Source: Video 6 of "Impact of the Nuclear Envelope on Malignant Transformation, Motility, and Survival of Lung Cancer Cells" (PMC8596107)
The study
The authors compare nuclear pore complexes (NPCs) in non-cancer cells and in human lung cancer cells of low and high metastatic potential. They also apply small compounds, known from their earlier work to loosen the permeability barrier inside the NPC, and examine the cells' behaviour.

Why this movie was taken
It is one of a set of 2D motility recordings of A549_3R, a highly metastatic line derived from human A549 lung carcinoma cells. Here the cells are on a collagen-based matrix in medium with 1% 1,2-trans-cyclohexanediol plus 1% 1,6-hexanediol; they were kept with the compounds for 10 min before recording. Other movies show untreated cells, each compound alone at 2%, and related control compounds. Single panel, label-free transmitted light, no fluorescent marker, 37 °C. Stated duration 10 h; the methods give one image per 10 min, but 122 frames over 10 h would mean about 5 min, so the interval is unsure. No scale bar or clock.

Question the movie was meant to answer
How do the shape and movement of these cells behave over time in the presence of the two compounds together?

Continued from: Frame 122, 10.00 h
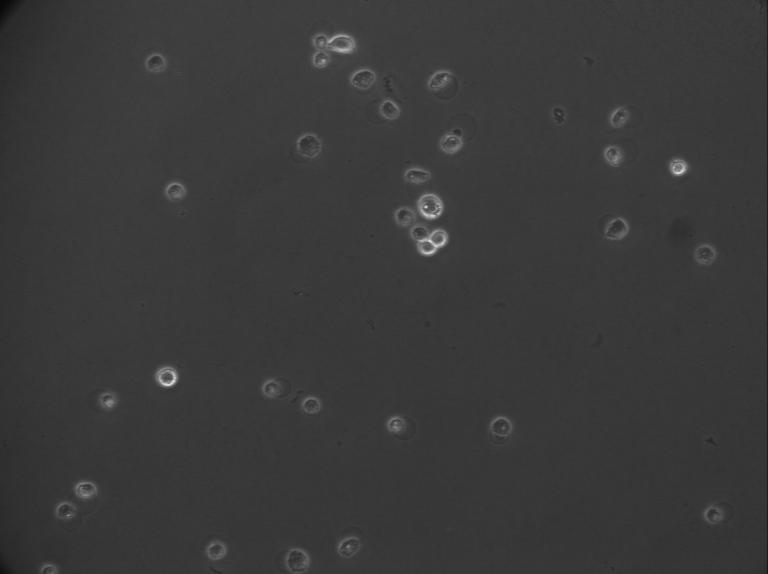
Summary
A549_3R cells normally crawl by coupling actin protrusion and myosin contraction to integrin grip on collagen, and in the companion untreated recording they do. Here that machinery never produces sustained travel. The recording plays twice: 5.04 h repeats 0.00 h and 7.27 h repeats 2.23 h. Real times below use 10 min per image, about twice the first-pass labels; companion 10 h recordings hold the same 61 images as one pass.

A few cells briefly spread in the first 40 min, then most angular or tapered cells round up within about 1.7 h, and several grow lobes or knobbly surfaces. This probably reflects weakened adhesion and a locally failing cortex under tension. Lysis begins at about 3.3 h: cells usually swell or bulge slightly, sometimes fade without warning, and leave granular remnants, often beside membrane balloons. Nine have failed by 4.5 h and 24 by about 7 h. At the end, six of 34 cells remain phase-bright and 28 are lysed in place. Phase contrast reports retained dense cytoplasm, not viability itself, and nuclear pores are not visible.

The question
The movie answers the question for shape and movement: cells in this field round up, bleb, fail to spread or migrate, and then mostly lyse. Comparing 0.00 h with 2.23 h shows lost corners, new lobes and the first ghosts; 10.00 h shows the endpoint, with cells almost where they began. The 5.04 h and 7.27 h frames are replays and add no independent evidence.

The companion recordings help with cause. Untreated cells and cells in the two control compounds spread and crawl. Cells in 2% 1,2-trans-cyclohexanediol round up but none visibly lyses in 10 h. In 2% 1,6-hexanediol about three quarters lyse, also from about 3.3 h. The mixture thus resembles hexanediol, even at half that dose. There is one field per condition, and the frames carry no treatment label.

It does not show whether leaky pores impair motility, because toxicity removes most cells. Hexanediol also acts elsewhere: at 1% it impairs kinases and phosphatases in vitro (PMC7948595), and in yeast it alters the cytoskeleton (PMC10376917).

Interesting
1. Neighbours die independently. The touching pair in the central cluster and the tapered cell of the upper group each stay bright beside two dead cells. Survivors may differ in volume control, cell-cycle stage or compound handling. The pattern is clear; the cause is unknown. Live-cell cycle reporters with a membrane-impermeant dye would test this.

2. Bulging does not predict fate simply. The oval cell above the central cluster bulges and later leaves its balloon on the same side, and all three two-lobed cells lose both lobes together, so local cortex detachment could guide rupture. But the knobbly cluster cell rounds smooth before dying later, and the angular cell at left blebs for about two hours, rounds up and survives. Perhaps the ability to withdraw blebs marks the more resistant cells. Confidence is moderate to low. Labelled actin, ezrin and membrane, imaged every few seconds, would test it.

3. Rounded cells and ghosts hardly drift: isolated cells shift by less than a fifth of a cell diameter before they lyse. Rounding may therefore reflect lost spreading with residual anchorage, rather than full detachment. In the cyclohexanediol recording one rounded cell does drift more than two diameters, so loose cells can move there. Immobility is clear; anchorage is only probable. Gentle flow, plus paxillin or interference-reflection imaging, would distinguish these.

